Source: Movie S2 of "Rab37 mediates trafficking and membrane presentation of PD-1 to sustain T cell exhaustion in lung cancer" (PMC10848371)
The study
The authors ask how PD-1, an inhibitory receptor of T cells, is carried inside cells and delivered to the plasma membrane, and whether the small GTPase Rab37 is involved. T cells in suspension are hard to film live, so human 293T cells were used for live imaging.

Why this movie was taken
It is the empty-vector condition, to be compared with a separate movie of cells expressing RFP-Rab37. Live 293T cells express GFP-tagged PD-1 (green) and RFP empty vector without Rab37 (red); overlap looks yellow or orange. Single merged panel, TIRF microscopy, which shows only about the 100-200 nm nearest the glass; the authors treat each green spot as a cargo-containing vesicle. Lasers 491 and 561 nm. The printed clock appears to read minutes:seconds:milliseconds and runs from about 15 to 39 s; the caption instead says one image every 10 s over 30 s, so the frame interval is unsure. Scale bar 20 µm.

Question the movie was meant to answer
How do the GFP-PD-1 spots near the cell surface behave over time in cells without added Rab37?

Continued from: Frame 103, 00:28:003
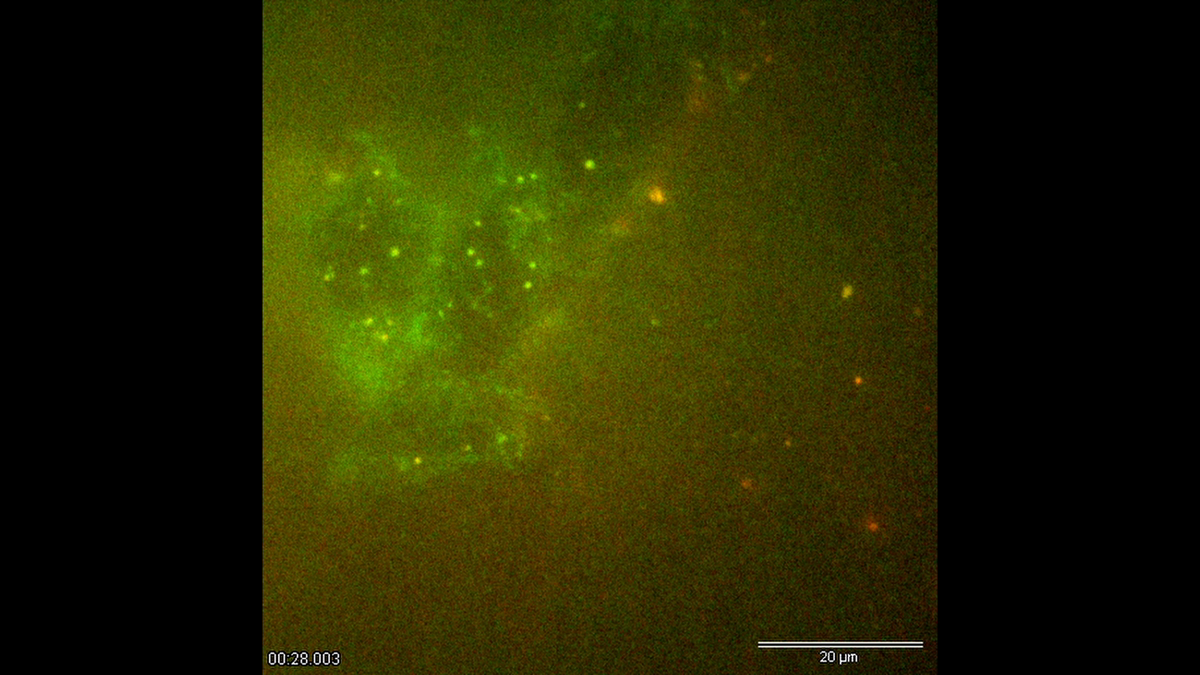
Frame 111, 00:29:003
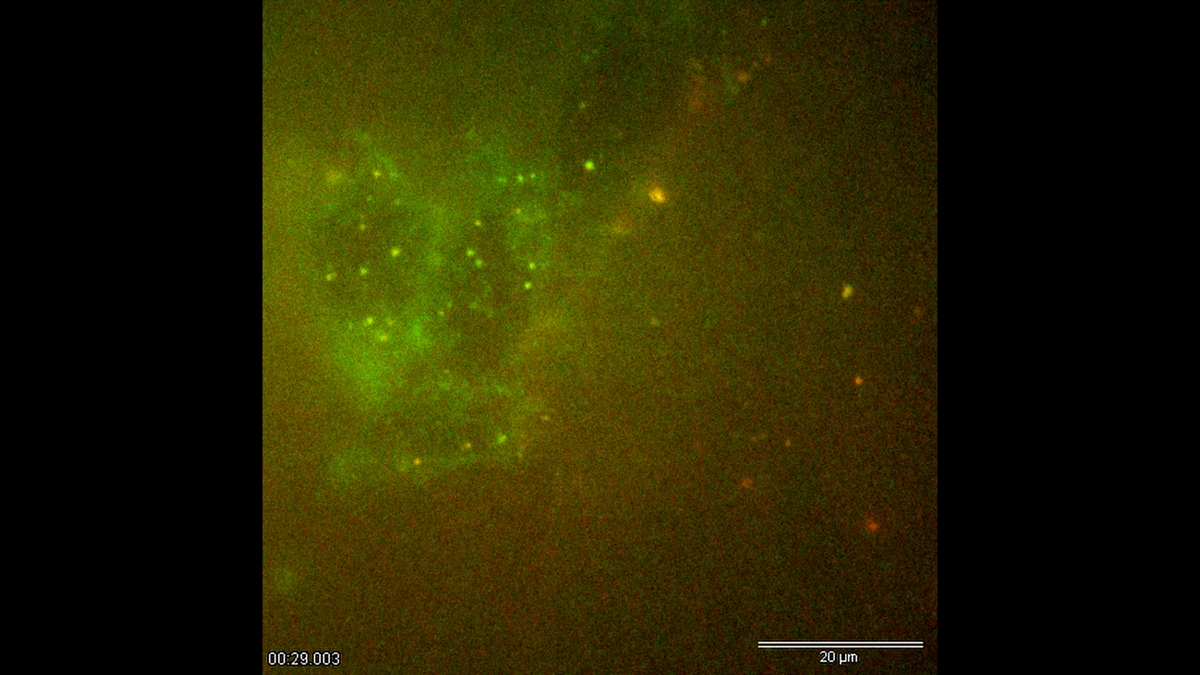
The 293T cell still holds most PD-1 carriers in place, but one spot now drops out of view. In the close pair below the upper-edge carrier, the inner GFP-PD-1 spot had already weakened by more than half since 21 s, and now only its partner remains clear. The gradual loss, with no flash and no brightening of the membrane around it, fits a carrier sinking out of the illuminated depth better than fusion, although slow PD-1 release cannot be excluded.

The pair near the outer side closes up, leaving a faint shoulder of the dimmer carrier. Having parted before, these two are probably jostling within the resolution limit. The trio and most other bright spots stay within about 0.2 µm, and none disperses into the membrane. At the lower edge, the PD-1 arch loses its outer limb and leaves one compact spot, so the arch was probably a passing change in focus or haze rather than stable membrane rearrangement. The small carrier nearby again has RFP on its GFP.

A broad, dim GFP patch appears well outside the footprint, probably the loose fragment or vesicle coming back toward focus rather than PD-1 spreading after fusion.

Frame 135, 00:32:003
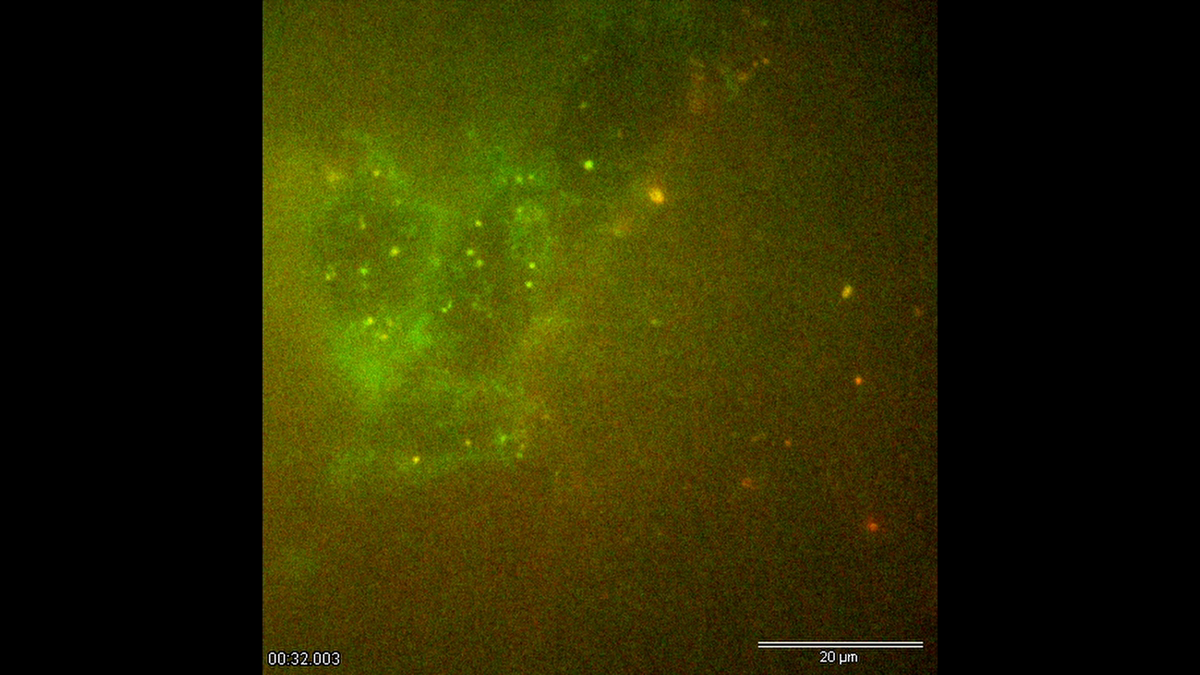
The 293T cell still confines its PD-1 carriers beneath the adherent membrane, but the brighter of two small carriers near the middle of the footprint makes a short directed-looking step. It sits about 1.4 µm from its neighbour until 30 s, then moves roughly 0.4 µm toward it by 31 s and stays there, while both GFP-PD-1 spots look clearer. A brief motor pull or a switch between tethering sites could do this; in either case, the stop shows no sustained microtubule run.

The upper-edge carrier holds its position but has dimmed to about half its signal at 24 s, although its neighbour has not and GFP across the field is no lower. Its surroundings do not brighten, so it is probably rising slightly off the membrane, not fusing; slow loss of PD-1 would look similar.

The outer pair partly opens again, which favours jostling over the dimmer carrier having sunk. The trio and most bright spots barely move, and none disperses into the membrane. The lower-edge arch's outer limb returns as small spots, so a changing focus remains likely. The GFP body outside the footprint sharpens, drifts some 2-3 µm and blurs again, supporting a floating fragment or vesicle.

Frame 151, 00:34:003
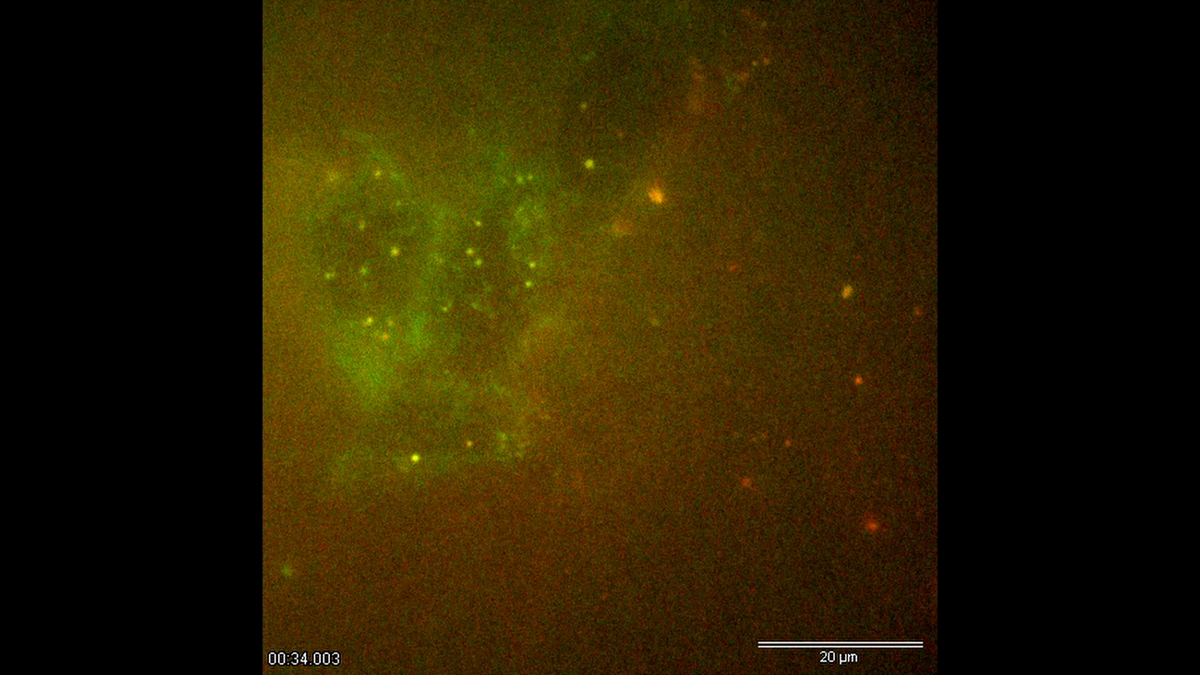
The 293T cell still keeps its PD-1 carriers within small territories beneath the adherent membrane. Most bright GFP-PD-1 spots, including the trio, shift by 0.2 µm or less, while the dimmer member of the outer pair swings from above its brighter neighbour to beside it, again as expected of a carrier confined by a tether or actin cage.

The mid-footprint carrier that stepped at 31 s stays at its new position within about 0.1 µm. Its partner is the one that changes, becoming a faint, drawn-out patch farther away around 33 s and then lying close again, weaker; it may be moving in depth, although a flexing endosomal tubule is possible.

The upper-edge carrier has fallen below half its signal at 24 s, a loss that began before the present field-wide GFP drop, yet it neither moves away nor spreads. At the lower edge, an RFP-rich spot becomes brighter in both channels while GFP fades across cell and background. It may be settling nearer the glass; without spreading signal, this is not PD-1 delivery. The field-wide GFP loss also explains the trio's relatively stronger RFP. Outside the footprint, the GFP body sharpens about 2 µm farther on, consistent with a drifting fragment.

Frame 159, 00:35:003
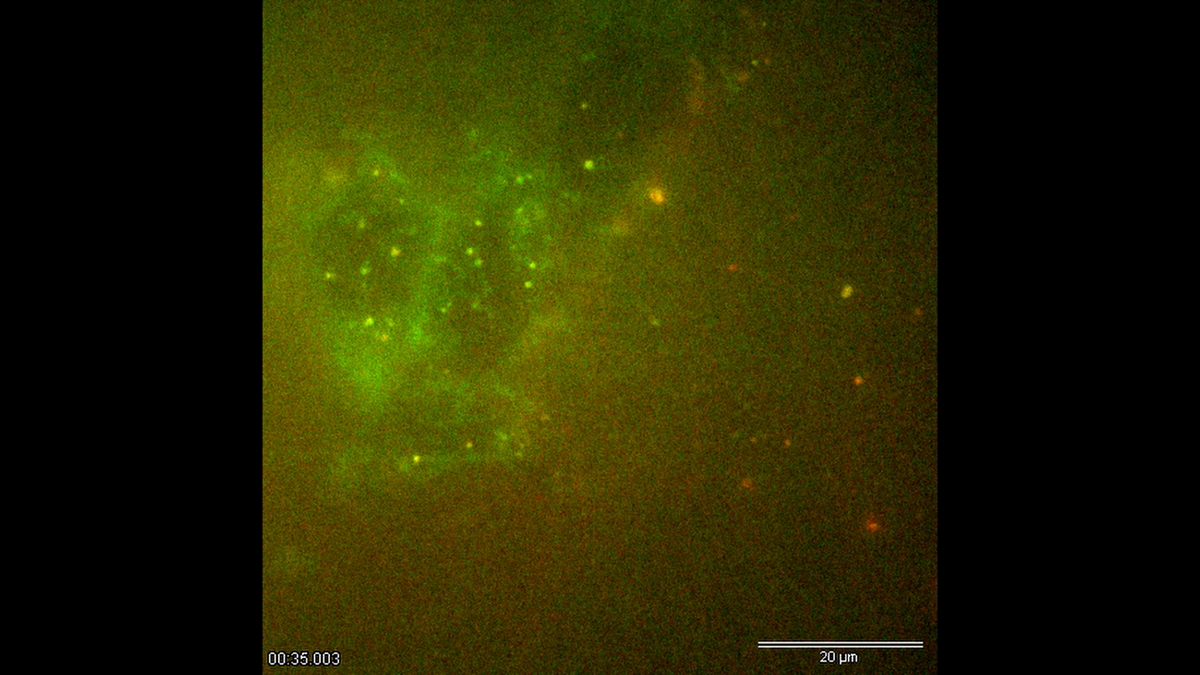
The 293T cell keeps its PD-1 carriers confined beneath the adherent membrane for another second. The trio and most other bright GFP-PD-1 spots shift by no more than about 0.2 µm, while a small dim one in the upper part of the footprint moves roughly half a micrometre and sharpens, still within tether range.

The mid-footprint partner that had looked drawn out is again a distinct spot about 1 µm from its neighbour, which favours two jostling vesicles over a flexing endosomal tubule. In the outer pair, the dimmer member shrinks to a faint shoulder, probably by moving slightly in depth. The upper-edge carrier stays dim but in place, much weaker than at 24 s.

The RFP-rich lower-edge spot dims in both channels even though GFP rises across cell and background, so it more likely fluctuates in depth than settles steadily nearer the glass. No spreading signal accompanies the loss, so fusion is unsupported. The field-wide GFP rise means the brighter haze does not show newly delivered PD-1. Outside the footprint, the drifting GFP body blurs again.

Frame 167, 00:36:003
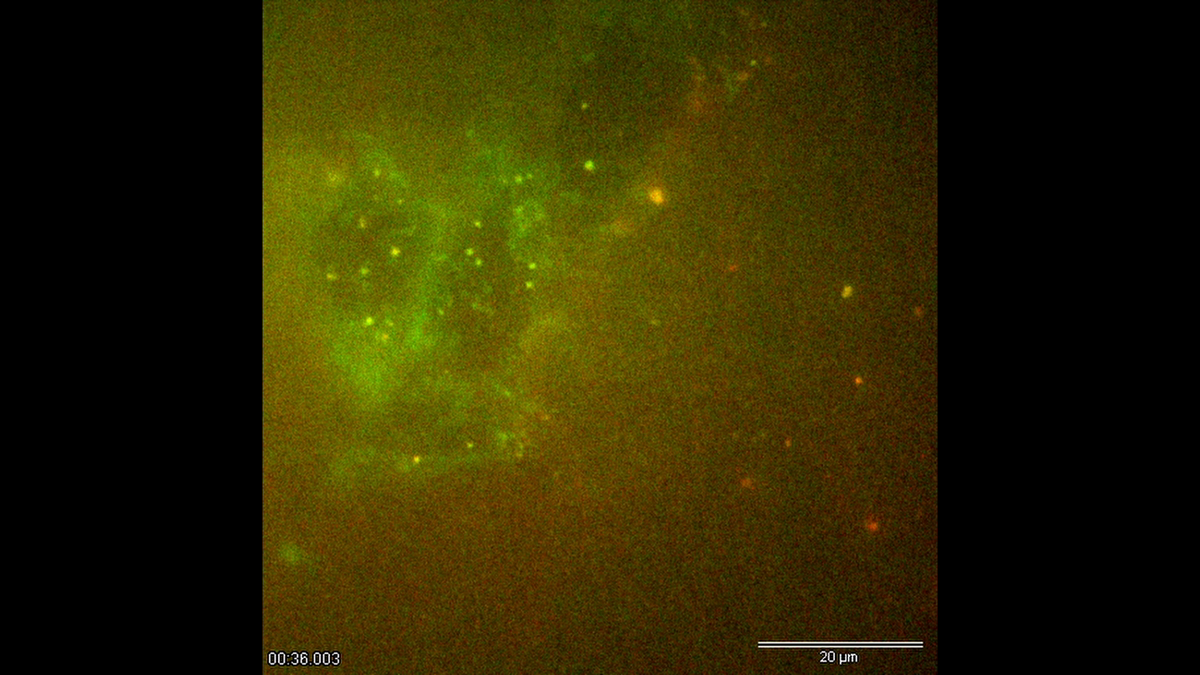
The 293T cell continues to hold its PD-1 carriers beneath the adherent membrane, while the mid-footprint pair opens up again. The clearer GFP-PD-1 spot shifts about 0.4 µm away as its partner fades to a trace, taking their separation from about 1 to 1.6 µm, close to the spacing before the 31 s step. That return supports two vesicles wandering within small territories, not a motor-driven run or fusion. The trio and most other bright carriers stay within 0.2 µm.

In the outer pair, the brighter member loses GFP and the spot becomes elongated, so the two are now more nearly equal. This probably reflects a small move in depth; no PD-1 spreads around it as delivery would predict. The small lower-edge carrier still carries RFP on its GFP, somewhat weaker than a second ago, so the two signals keep company as they would in one compartment. Outside the footprint, the loose GFP body becomes more compact, again as expected of a floating fragment moving through focus.

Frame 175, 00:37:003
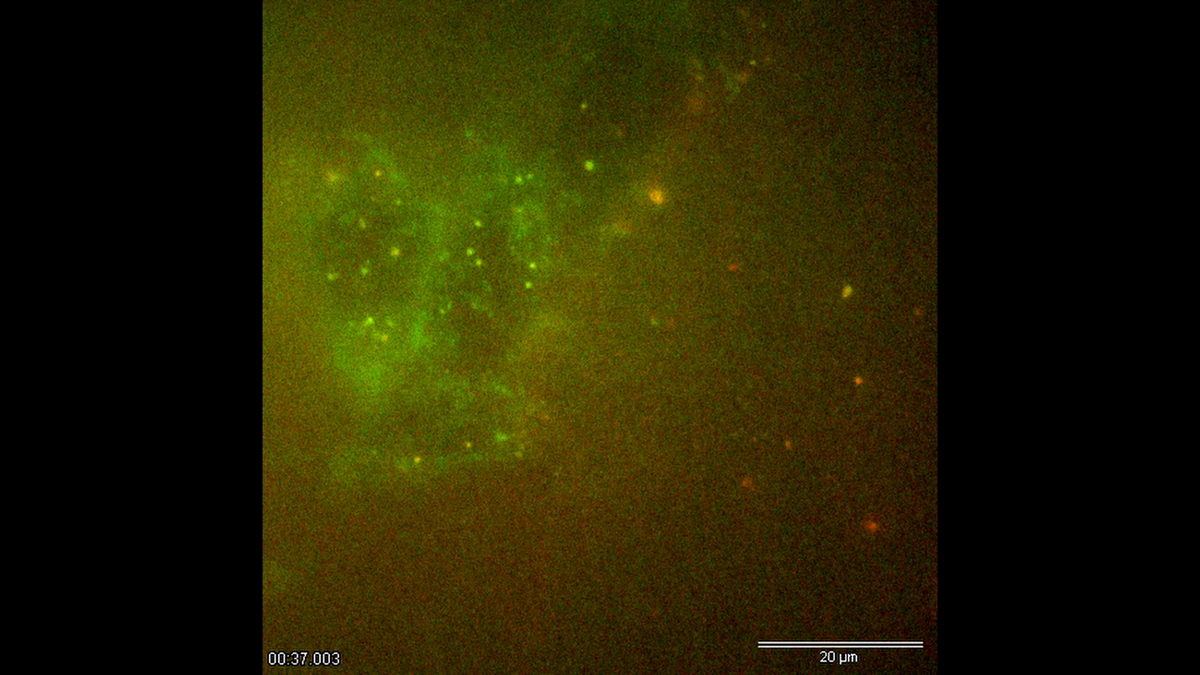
The 293T cell keeps its PD-1 carriers confined beneath the adherent membrane, and most bright GFP-PD-1 spots again stay within about 0.2 µm. Near the middle of the footprint, the carrier whose partner had faded to a trace now has a distinct neighbour about 1.1 µm away. This is probably the same vesicle rising back into the illuminated depth, so its fading at 36 s need not have been loss or fusion.

The brightest member of the trio dims and becomes slightly irregular. Another bright carrier dims too, as does the background, so slight defocus or lower illumination explains it better than PD-1 release, and no PD-1 spreads around it. The upper-edge carrier goes against this by brightening slightly, which suggests that it is returning toward the glass after its dim spell.

The small lower-edge carrier keeps its RFP and GFP together, which favours a mixed compartment over chance overlap. The loose GFP body fades to a faint blur about 3 µm away from its last position, as a fragment moving out of focus would.

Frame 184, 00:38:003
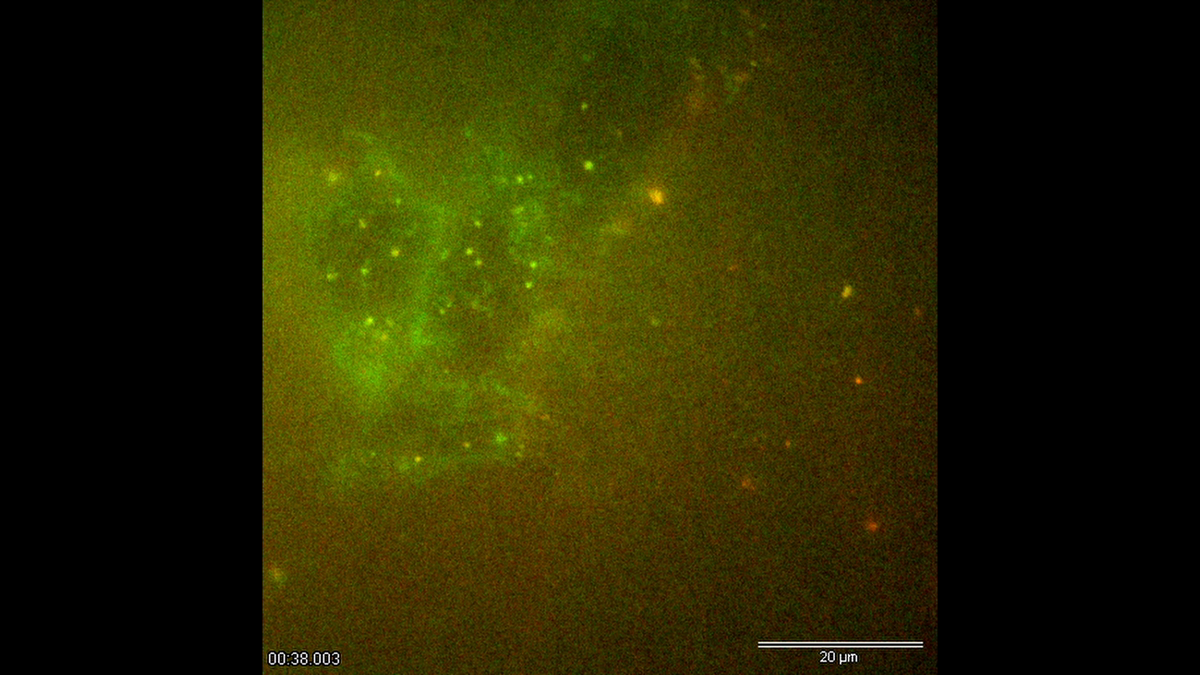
The 293T cell keeps its PD-1 carriers confined beneath the adherent membrane, with the bright GFP-PD-1 spots again staying within about 0.2 µm. The brightest member of the trio, dim and irregular at 37 s, is compact again, which supports a passing focus or illumination change rather than PD-1 release. The mid-footprint pair keeps its spacing of just over 1 µm, and the outer pair shows a shoulder again as its dimmer member reappears, as expected of two tethered neighbours. The upper-edge carrier continues to recover its GFP.

A short, elongated spot sharpens at the top of the ring of haze on the inner side of the footprint. This is not a new arrival: it is the surviving carrier of the pair below the upper-edge carrier, which has kept this place throughout. Its lengthening may mean that its lost neighbour is faintly back, but one frame cannot exclude flicker, and no PD-1 spreads from it.

The loose body outside the footprint sharpens less than a micrometre away, with GFP and RFP lying within about 0.3 µm, and it is still moving through focus.

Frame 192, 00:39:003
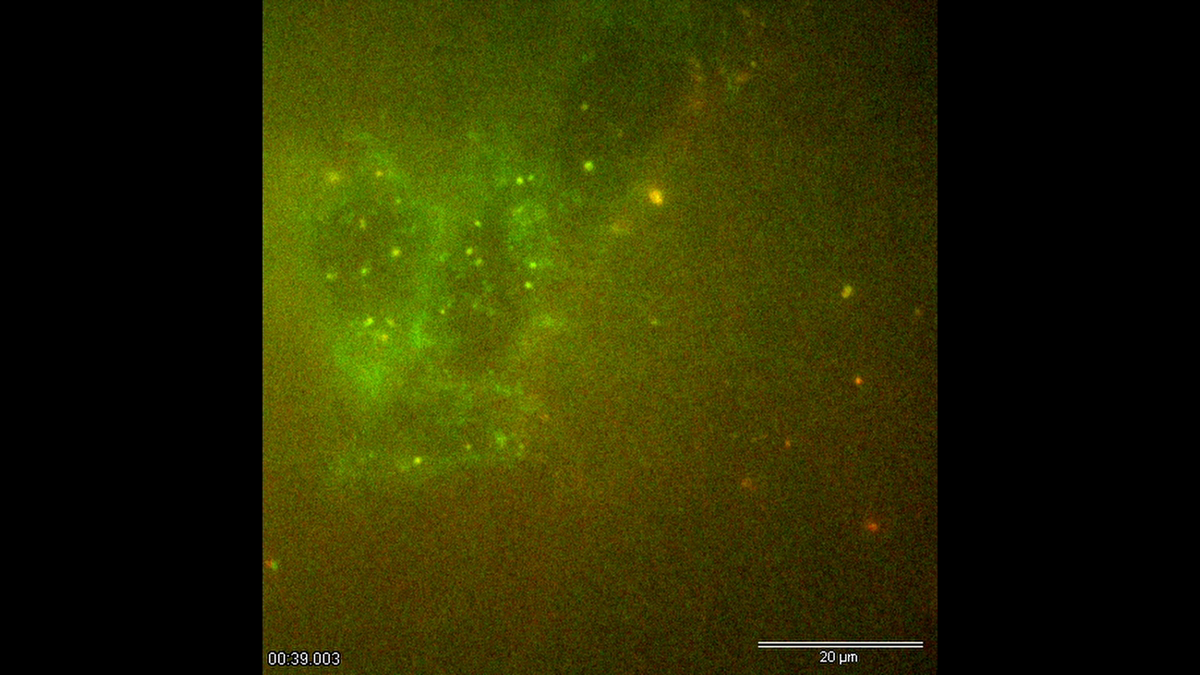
The 293T cell still holds its PD-1 carriers beneath the adherent membrane as the movie ends: the trio, the upper-edge carrier and nearly all other bright GFP-PD-1 spots stay within about 0.2 µm. The upper-edge carrier has regained most of the GFP it lost up to 34 s, so that dimming was mainly reversible, as a move in depth would be, and not PD-1 release. The mid-footprint pair keeps its spacing while its dimmer member weakens. The spot on the inner ring of haze is less elongated but still there.

Outside the footprint, the loose body moves about 1.4 µm and its GFP and RFP separate by about half a micrometre. The offset has not followed the distance moved at earlier times, so motion between exposures and tumbling both remain possible.

Across 24 s of clock time, these cells without added Rab37 show persistent PD-1 spots jostling in small territories, with no sustained run or convincing fusion. Tethering or actin caging could explain this, but slow endosomes or lysosomes fit as well, especially because nearly every persistent spot also gives RFP-channel signal. Fusion flashes shorter than the frame interval could be missed.

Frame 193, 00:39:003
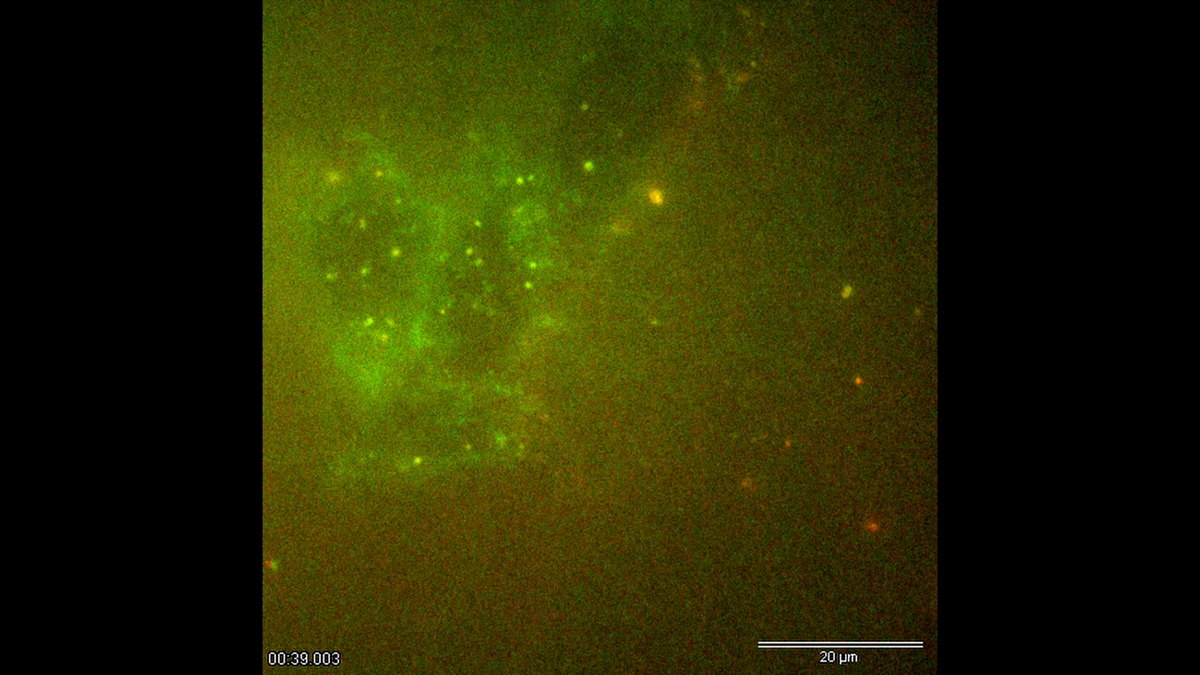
The 293T cell shows no further PD-1 carrier behaviour here: the clock has not advanced, and every GFP-PD-1 spot, the haze and even the background grain match the previous frame, so this is almost certainly the same exposure repeated. The carriers' perfect stillness therefore adds nothing to the case for tethering or actin caging, and the absence of a spreading flash adds nothing against fusion. The evidence still ends with persistent carriers confined to small territories. How strongly that argues against brief runs or fusion depends on the uncertain frame interval, since wider spacing would let more of them pass unseen. Whether Rab37 changes this behaviour can be judged only against the RFP-Rab37 movie.

